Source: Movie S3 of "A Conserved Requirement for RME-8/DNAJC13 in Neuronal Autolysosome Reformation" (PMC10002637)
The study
The authors ask what the Hsc70 co-chaperone RME-8/DNAJC13 does in neurons, using C. elegans touch neurons and cultured primary mouse cortical neurons, with attention to lysosomes and autophagy.

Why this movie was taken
It shows the knockdown condition in mouse neurons; a companion movie shows control shRNA. Cortical neurons from E18-19 mouse embryos were co-transfected at DIV5 with GFP-LAMP1 and DNAJC13 shRNA and filmed live at DIV16. Green is GFP-LAMP1, marking lysosomal organelles. Single panel: processes close to the soma, with the soma side to the right. Confocal, 60x oil lens, 37°C. The caption gives one image every 2 s for 200 s, which would be about 100 images, but the file has 150 frames, so the real time per file frame is unsure. No clock or scale bar is visible in the frames shown.

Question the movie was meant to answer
What do GFP-LAMP1-labelled organelles look like in the processes of a neuron expressing DNAJC13 shRNA, and how, if at all, do they move or change over time?

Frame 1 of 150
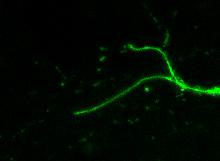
This is the proximal arbor of a cortical neuron, where a thick neurite leaves the soma and forks into two branches. LAMP1 is a glycoprotein of the limiting membrane of late endosomes, lysosomes and autolysosomes. In healthy neurites these are usually discrete vesicles, carried along microtubules by kinesin and dynein, with many degradative ones near the soma. After autophagy, autolysosomes can also extend membrane tubules that must be cut to regenerate lysosomes. DNAJC13 recruits Hsc70 and is best known for remodelling coats and sorting domains on endosomes; the knockdown probes whether lysosomal membranes also need it.

At the start, most GFP-LAMP1 lies in smooth, nearly unbroken strands rather than separate puncta. One runs from the fork along each branch, and both join a denser mass toward the soma. The long branch's strand stops abruptly, while the other ends in a small knob with faint spots beyond it. This would fit lysosomal membrane drawn into long tubules that have not been severed, but one frame cannot establish that: closely packed organelles, or overexpressed LAMP1 on the surface of a thin neurite, could look similar, and an end may simply leave the focal plane. Scattered dim puncta nearby may belong to other processes. Movement, budding or breakage cannot yet be judged.

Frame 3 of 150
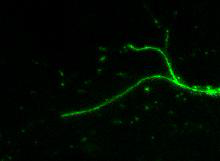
The LAMP1 membrane in the long branch is extending away from the soma. Its pointed leading end advances in both successive images, further in the first step, adding roughly an eighth to the strand's length beyond the fork. The strand stays continuous behind it, so this looks like one tubule lengthening or sliding outward rather than a vesicle catching up. In other cells, kinesin pulls lysosomal tubules along microtubules, and that is probably what drives this, with membrane drawn from the pool toward the soma.

This weakens the idea that LAMP1 simply coats the neurite surface. A focal shift exposing more of a fixed strand is less likely, since the other branch's knobbed end and its nearest neighbouring spots hold position, but a local tilt remains possible.

No severing is visible. Bright spots around the fork and the somatic mass vary between images too much to count as budding. Extension alone does not show that scission has failed.

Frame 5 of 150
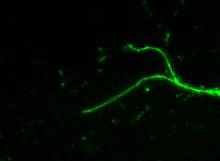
The long branch's LAMP1 tubule has reversed and is now shortening toward the soma. Its tip slips back slightly, then much further in the second step, losing about a sixth of the length beyond the fork, more than the earlier extension had gained. The remaining strand keeps its course and stays continuous to the fork, and no labelled piece is left in the vacated stretch, so this looks like withdrawal rather than a cut. Probably kinesin's hold on the tip gave way, letting membrane tension or dynein draw the tubule back along its track; neither motor is visible here.

The earlier outward run was therefore one phase of a reversible movement, not steady growth. Tip reversal fits a dynamic tubule inside the neurite better than a fixed surface coat, although a local focus change could also hide and reveal an end. The other branch's knobbed strand barely changes, so the two tubules are not retracting together.

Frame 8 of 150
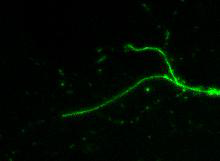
The long branch's LAMP1 tubule has switched back to outward growth. Its tip barely moves at first, then advances in two steps, the last much the larger. It gains about a fifth of the length beyond the fork, roughly what the retraction cost. The strand stays continuous behind the tip, and no separate vesicle is seen joining it, so renewed pulling by kinesin on the same membrane is the likely cause. Repeated reversal points to a tug-of-war between outward pull and membrane tension or dynein, and makes a focus change a weaker explanation.

Just beyond the fork, a brighter stretch of LAMP1 membrane shifts toward the soma and then stalls, while the tip moves outward. It could be a swelling or carrier sliding along the tubule, or the end of a second, overlapping tubule withdrawing; the strand may therefore be a bundle. The other branch's knobbed strand holds its reach. No cut or released fragment is visible.

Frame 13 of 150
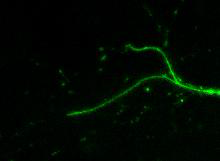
The long branch's LAMP1 tubule has stopped growing and is hovering near its furthest reach before slipping back slightly. Its tip first jitters out and in with no net gain, then withdraws about 5% of the length beyond the fork, mostly in one step. The pull outward and the recoil therefore seem nearly balanced, unlike the earlier large runs. The outermost stretch looks somewhat brighter as it slips, perhaps membrane bunching behind the tip, though the brightness varies too much to be sure. The strand stays continuous, and no piece is left behind.

The brighter membrane just beyond the fork stays roughly where it stalled, so it still could be a swelling or a second tubule's end. The knobbed strand also keeps its reach.

Above that branch's bend, a discrete elongated LAMP1 organelle makes one quick hop toward the branch and stops. Separate organelles thus still move here, but this one may belong to another process, so it cannot show how this neurite's transport fares.

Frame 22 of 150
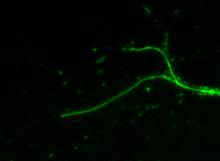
The long branch's LAMP1 tubule keeps reversing without settling: it grows to about 6% beyond its starting reach, mostly in the first step, slips back by slightly more, then recovers most of that in one fast step. The balance noted earlier therefore persists as a repeated contest, probably kinesin pulling against membrane tension or dynein. The strand stays continuous throughout, with no fragment shed.

The other branch's tubule now changes too. Its hooked, knobbed end holds for most of the interval, then is lost: the strand briefly ends short, then runs straighter and slightly further out, while a discrete spot sits off its line near the old knob. Part of the knob may have pinched off, or the tubule may have pulled away from a vesicle it had only touched; no connecting neck is resolved. If it is fission, cutting is not abolished here.

Beyond this end, one small LAMP1 organelle drifts outward and its neighbour lengthens, so separate organelles remain mobile and deformable, although whether they lie in this neurite is unclear.

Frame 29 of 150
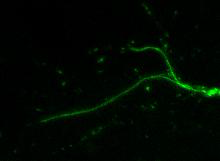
The long branch's LAMP1 tubule makes its longest net outward run yet, gaining about a sixth of its length beyond the fork and reaching further than at any earlier point. It creeps out, slips back partway, then surges in two large steps. The membrane stays continuous but looks thinner and dimmer toward the end, as if stretched faster than new membrane flows in. Outward pull, probably by kinesin, is winning for now; kinesin KIF5B helps extrude autolysosome tubules in other cells [PMC7773396].

The brighter stretch just beyond the fork does not drain somaward: its blunt end runs outward along the branch to the bend within about four frames, then fades, leaving a single thin strand. Its position before that run favours a second, overlapping tubule extending beside the first, although a swelling or carrier moving outward along it would look much the same.

The other branch's tubule shortens slightly, leaving one or two spots beyond its end. This fits either fission or loss of contact with a vesicle; no neck is resolved. Nearby, the elongated LAMP1 organelle becomes compact, showing that separate organelles still reshape. No fragment separates from the long tubule.

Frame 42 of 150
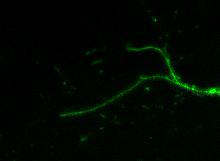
The long branch's LAMP1 tubule reaches its furthest extent yet and then gives the ground up. It gains a little more in one step, collapses by about a sixth of its length beyond the fork within two frames, surges back to the same limit three frames later, erodes slowly, makes one last partial regrowth and then loses about a sixth again in two steps. Stopping twice at the same reach suggests a limit, perhaps rising membrane tension or the supply from the soma, against which outward pull, probably by kinesin, fails. The strand stays continuous, with no piece left in the vacated stretch, so this is again withdrawal, not severing.

The other branch's tubule reaches the spots beyond its end and regains a hooked tip, which then holds. This favours touching or fusing with nearby vesicles and weakens the earlier hint of fission, although a detached piece could also have rejoined.

At the long branch's bend, a short LAMP1 spur points off the main strand where the second strand's end had run out before, so it is probably that tubule's end, or an adjoining vesicle. In a thin process below the long branch, one separate organelle runs outward and then back, so transport there works in both directions.

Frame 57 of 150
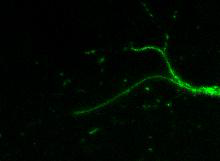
The long branch's LAMP1 tubule is now mostly retracting, losing about a tenth of its length beyond the fork. It drops quickly, holds for most of the interval, then slips back in uneven jerks, partly recovering between them, so the outward pull, probably kinesin's, resists for a while before yielding. The strand stays continuous and leaves nothing behind. The spur at its bend vanishes early, which fits a second tubule's end withdrawing or a vesicle moving off.

The parent neurite contains more than one LAMP1 tubule: near the fork its membrane resolves into roughly parallel strands. The other branch's base thins to one strand, then a blunt, bright rod gathers on the outer side of the fork and the membrane there thickens. This supports the bundle idea, and could be tubules sliding past each other or organelles arriving from the soma. The image as a whole brightens at the last frame, so brightness alone says nothing there.

That branch's tubule ends slightly shorter, again leaving spots beyond its tip, so it may repeatedly touch and release vesicles; fission remains unresolved. At its bend, faint beaded membrane leads outward and condenses into a bright spot, perhaps in a side branch or crossing process.

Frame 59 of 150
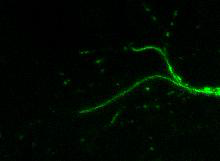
The long branch's LAMP1 tubule keeps withdrawing, but in one fast step that costs about 7% of its length beyond the fork; then the tip holds. It stays continuous and sheds nothing, so a brief slip followed by renewed anchoring, probably by motors, fits better than cutting.

In the other branch, a bright LAMP1 lump shifts a short way outward along the base, while the blunt rod beside the fork stays put and shows up more clearly alongside the main strand. Membrane is therefore moving into this branch, though only modestly: the whole image brightens in this interval, and compared with the rest of the same branch the base gains nothing lasting. The rod and lump could be separate lysosomes or the end of a second tubule from the parent neurite, which suits the bundle idea. The branch's tip barely moves.

The beaded membrane at this branch's bend loses its link to the bright outer spot, leaving a short stub. That could be fission, or merely beads moving apart, since continuity was never clear. Below the long branch, an elongated organelle makes a fast run somaward, turning and lengthening, as if following a curved track, perhaps in a crossing process.

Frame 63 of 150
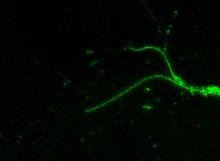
The long branch's LAMP1 tubule mostly holds, creeps slightly outward, then loses about 8% of its length beyond the fork in one quick slip. It remains continuous and leaves no piece behind, so the anchored tip, probably held by motors, has again yielded without cutting.

The membrane brightening in the other branch does not travel on: it recedes to the fork, leaving a thin strand, and the blunt rod merges into the mass there. The earlier redistribution was therefore a brief excursion, fitting a second tubule extending and withdrawing. Meanwhile, in one fast step, beaded LAMP1 membrane broadens the parent neurite partway toward the fork, probably organelles arriving from the soma, although a focus change could contribute. This branch's tip barely moves.

The elongated organelle below the long branch continues somaward, slows, and stops beside a spot as a compact, bright body. It may have docked or fused, but overlap alone would look similar. Long-distance transport of separate organelles clearly persists, though perhaps in another process.

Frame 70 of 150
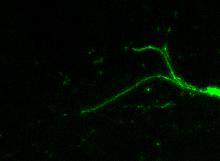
A second LAMP1 strand now extends through the shorter branch, from the fork to its bend. A discrete spot just above the bend creeps down to it and meets the strand. The branch's base then thickens and resolves into two close parallel strands, the outer one leading to the spot. This strengthens the bundle idea, and the spot and tubule have probably made contact or fused, although overlap could look similar. The branch's main tip ends slightly shorter, again leaving a spot that stays put, so release or fission remains open.

The long tubule reverses again: its tip slips slightly inward and holds, then advances unevenly, regaining about 5% of its length beyond the fork, with no fragment shed. As it does so, a faint separate LAMP1 vesicle runs somaward along the same line from well beyond the tip and slows close to it. The neurite therefore continues past the tubule, and inward transport, probably by dynein, works there.

The organelle below does not stay docked. It stretches into a beaded streak, then an elongated piece lies further somaward with faint beads behind, so its stop was a pause. It may have divided, or been several vesicles.

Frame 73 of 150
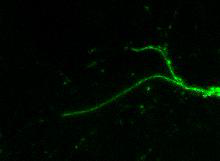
The long branch's LAMP1 tubule makes another strong outward run, gaining about a fifth of its length beyond the fork, with the middle step fastest. It stays continuous. The faint vesicle that had just come in toward the tip turns round and moves outward ahead of it along the same line. Reversal at the moment the tubule starts to grow suggests that both share this neurite's tracks and that outward pull, likely by kinesin, took over on both, though one coincidence cannot show it.

The shorter branch's second strand reaches past the bend as a thin spur, then withdraws in a single step. As it goes, the spot at the bend dims and a bright swelling appears midway between bend and fork, with dimmer membrane beyond it. This fits a tubule recoiling and bunching at its end, or an organelle released from the bend and carried somaward; no cut is resolved. The branch's main tip holds.

The organelle below runs obliquely somaward, comes alongside the parent neurite, and is no longer distinct. It may therefore have travelled in another process of this neuron, rather than a crossing one as suggested earlier, but overlap cannot be excluded and fusion is unproven.

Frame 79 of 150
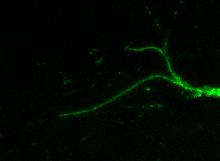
The shorter branch is redirecting LAMP1 membrane: its second strand has withdrawn, and a new faint one now leads outward from the bend. The midway swelling is gone after one step while the base brightens, leaving a single thin strand. That is what a recoiling tubule would do, but an organelle carried quickly to the fork would do the same, so neither is favoured. From the bend, a short spur then lengthens unevenly, heading toward a scatter of spots beyond. This suggests a side branch entered by a tubule or closely spaced vesicles, rather than a crossing process. The branch's main tip regains its neighbouring spot and mostly stays there, which again favours repeated contact over fission.

The vesicle that had moved ahead of the long tubule turns back and meets its tip within two frames, then is no longer distinct; it probably docked or slid alongside. The tubule slips inward by about 5% of its length beyond the fork, recovers unevenly, then jumps outward in the last step for a small net gain, without shedding a piece. Separate organelles still move: the elongated one hops toward the shorter branch, then pauses, and a beaded row forms below the long branch.

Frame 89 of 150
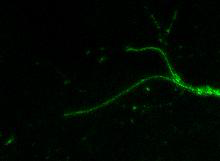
The side branch at the shorter branch's bend is now losing its link to the main LAMP1 strand and sending membrane outward. The spur parts from the bend at once, leaving a gap below a short rod. The rod breaks into beads, and a bright spot appears further out, followed by two diverging beaded streaks. This could be tubule fission, but vesicles leaving after close contact would look the same, since no neck was resolved. The two paths suggest the side branch divides, or that processes cross there. Outward transport, probably by kinesin, continues.

The long tubule behaves differently: after a slight outward creep it loses about 10% of its length beyond the fork, fastest midway, then recovers nearly half. It stays continuous and sheds nothing. The shorter branch's tip briefly shortens and recovers.

In the row below, an elongated organelle seems to move outward and ends as a compact spot. Another briefly comes alongside the parent neurite and is lost from view, possibly by overlap or fusion.

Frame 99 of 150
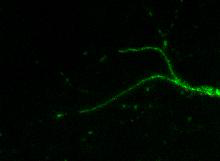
Separate LAMP1 organelles now move somaward in the stretches that the tubules reach. A bright one runs in from far beyond the long branch's tip, slows, and all but touches the tip, but by the last frame it has sprung back outward and a clear gap has reopened. It is an arriving organelle, not a shed piece. Inward transport, probably by dynein, thus brings cargo along the neurite beyond the tubule, and a first meeting need not end in capture: either the two never joined, or a brief attachment gave way.

The long tubule creeps out, then loses about a sixth of its length beyond the fork, mostly in one step, and holds. The shorter branch's tubule advances as the long one withdraws. They may be pulled by separate motors, or membrane freed from one may be taken up by the other.

In the side branch, beads on one path creep back, reach the bend as a rod that briefly seems to join the strand, and end as a compact body above it. Earlier outward traffic therefore reverses, which favours contact and release over permanent fission.

A spot also appears beside the parent neurite and moves away from it, hinting at another side process.

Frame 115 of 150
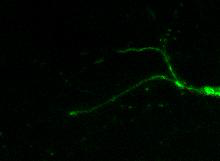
The long branch's LAMP1 tubule and the separate organelle beyond it end up meeting. The organelle first finishes its rebound, moving well away from the tip, comes partway back, and then hovers at one place for about a dozen frames while the tubule grows toward it by about a seventh of its length beyond the fork and withdraws again by more. So its position is held by something other than the tubule, perhaps its own opposed motors. Near the end it sets off inward, the tubule regrows in the same step, and a bright bulb caps the strand. They probably docked or fused; overlap could look the same, and part of the regrown tip may be membrane trailing from the organelle.

The shorter branch's tubule moves the opposite way: it shortens while the long one grows, springs out as that one recoils, and begins to shorten as it regrows. Both draw on membrane at the fork, so shared tension could link them, though correlated motor pulling is not excluded.

The compact body above the bend briefly touches the strand, separates and gives way to scattered beads, again fitting contact and release. LAMP1 membrane gathers at the fork, joined to the somatic pool by a thinner strand.

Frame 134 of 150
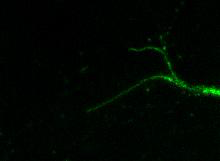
A LAMP1 swelling is travelling somaward along the long branch's tubule. The bulb that capped the tip leaves it quickly, then moves unevenly but always inward, past the branch's bend and almost to the fork, while thin membrane still extends beyond it. It is most likely the organelle that arrived at the tip, carried on along the same tracks, probably by dynein, although a bulge sliding within the tubule would look similar. Either way, this neurite can carry LAMP1 cargo inward over a long distance.

The tubule loses about a tenth of its length beyond the fork soon after the bulb leaves, partly regrows, then withdraws again. The shorter branch's tubule first dips and springs back out as the long one slips, once more moving oppositely, then retracts too, by about a seventh overall. With both shorter at the end, any shared-tension link holds only for the quick movements. Beyond the shorter branch's tip, a separate organelle drifts outward, widening the gap.

A swelling appears at that branch's bend and then slides somaward to about midway, where it remains; meanwhile beads from the side branch reach the bend again, fitting repeated contact. The compact mass at the fork spreads along the parent neurite. No fragment is seen being cut off.

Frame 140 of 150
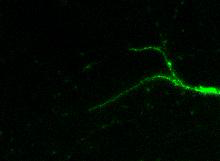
Side-branch LAMP1 organelles again come into contact with the shorter branch, while both main tubules nearly stop. The long tubule shortens by only about 3% of its length beyond the fork and the other tip holds, so outward pull, probably by kinesin, now roughly balances recoil.

The swelling carried somaward along the long tubule is no longer distinct at the fork, fitting delivery into the membrane there. In the shorter branch, a midway swelling first slips toward the fork and fades. Side-branch beads then line up down to the bend, which brightens; next the beads are separate again and a much brighter swelling sits midway. It was probably handed over there and carried somaward, although membrane from the fork could also supply it, and this frame is brighter overall.

The dense somatic LAMP1 pool extends toward the fork and absorbs a small patch ahead of it. Below the long branch, an organelle runs somaward and stretches into a beaded streak, so separate transport persists. No tubule is cut.

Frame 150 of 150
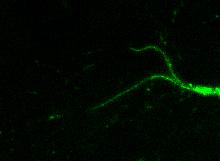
Both main LAMP1 tubules have reached a near-standoff: their tips end almost where they began, so outward pull, probably by kinesin, and recoil stay balanced. The shorter one becomes wavier near its tip, perhaps because it is under less tension.

Membrane nearer the soma is still moving. The shorter branch's midway swelling vanishes in the first step as the fork brightens, then a lump appears partway along the parent neurite, which fits somaward delivery, probably by dynein. Further lumps follow at the fork and at the edge of the somatic pool, and the pool spreads toward the fork, apparently absorbing most of them, though their identities cannot be traced.

A separate LAMP1 organelle runs somaward from far out toward the long tubule's tip but has not reached it, so inward transport persists.

The movie thus ends with long, dynamic, still-continuous tubules and no clear severing. That fits failed scission after DNAJC13 loss, but attributing it to the knockdown needs the control.

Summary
In this DNAJC13-shRNA neuron, GFP-LAMP1 fills the forked proximal neurite with long, smooth membrane tubules joined to a dense pool toward the soma. File frames are 1.3 to 2 s apart, depending on which caption figure holds; the whole image brightens at 57 to 58 and at 140, so brightness cannot be compared across those steps. The long branch's tubule grows by frame 3, retracts by 5, regrows by 8, and keeps reversing. It reaches the same furthest extent at 30 and 35, over a third longer than at the start, is withdrawn at 63, extended again by 73 to 89, and ends nearly a fifth shorter than it began. Kinesin probably pulls it out, while membrane tension or dynein draws it back. The shorter branch's tubule moves less; between about 89 and 119 its quick movements run opposite to the long one's. Parallel strands near the fork (57 to 73) suggest bundled tubules. Separate LAMP1 organelles move both ways and repeatedly meet tubules. One all but touches the long tip at 98, springs back, hovers, then enters at 114 and travels almost to the fork by 131. By 150 the somatic pool reaches further toward the fork. No clear severing was seen.

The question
The movie answers the descriptive part. LAMP1 membrane near the soma is mostly long, continuous tubules, with fewer and dimmer separate organelles around them (frames 1, 22, 63, 89, 150). These tubules are dynamic: the long one repeatedly extends and withdraws (1 to 8, 29 to 42, 63 to 73, 89 to 99), yet persists throughout. Separate organelles still travel (59 to 63, 65 to 75, 89 to 131, 150), so transport is not abolished. The companion control-shRNA movie looks different: its LAMP1 lies in discrete puncta moving along the neurite in both directions, and the signal along the process is about three to four times patchier than here. Possible detachments (22, 89) were ambiguous, and later contacts favoured touch and release. Persistent tubules fit failed scission. In other cells, RME-8 depletion leaves SNX1 on rather static endosomal tubules [PMC9642905], and blocking the last steps of lysosome reformation gives hyperextended tubules [PMC7773396]. But one neuron per condition, without a knockdown measurement or rescue, cannot establish cause, and the control shows a single unbranched process.

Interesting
1. The long tubule switches between runs and sudden withdrawals while remaining intact (frames 3 to 8, 30 to 42, 63, 99), and its quick movements oppose those of the other branch for part of the movie (89 to 119), but not in the first third. This could be a motor tug-of-war against shared membrane tension. I am confident of the reversals, moderately of the opposition, and not of the mechanism. Kinesin-1 or dynein inhibition, microtubule imaging and a membrane-tension probe would test it; cutting one tubule with a laser should make the other jump.

2. Organelles coming in along the neurite turn round at the long tubule's tip (70, 98) before a later approach brings them into contact (75, 114), and one then runs on along the tubule (114 to 131). Side-branch organelles also repeatedly contact the shorter branch (66 to 73, 138 to 141). Contact is likely, fusion uncertain, since an organelle could slide past on a neighbouring track. Photoactivatable LAMP1 or a loaded lumenal dye would show content mixing, and super-resolution imaging would exclude overlap.

3. Membrane near the fork comes and goes (52 to 63, 73), and the somatic pool ends spread toward it (150). The fork may sort membrane between branches. This is tentative, since bundles are barely resolved and focus may vary. Photobleaching each branch, with a cytosolic neurite marker, would reveal continuity and supply.

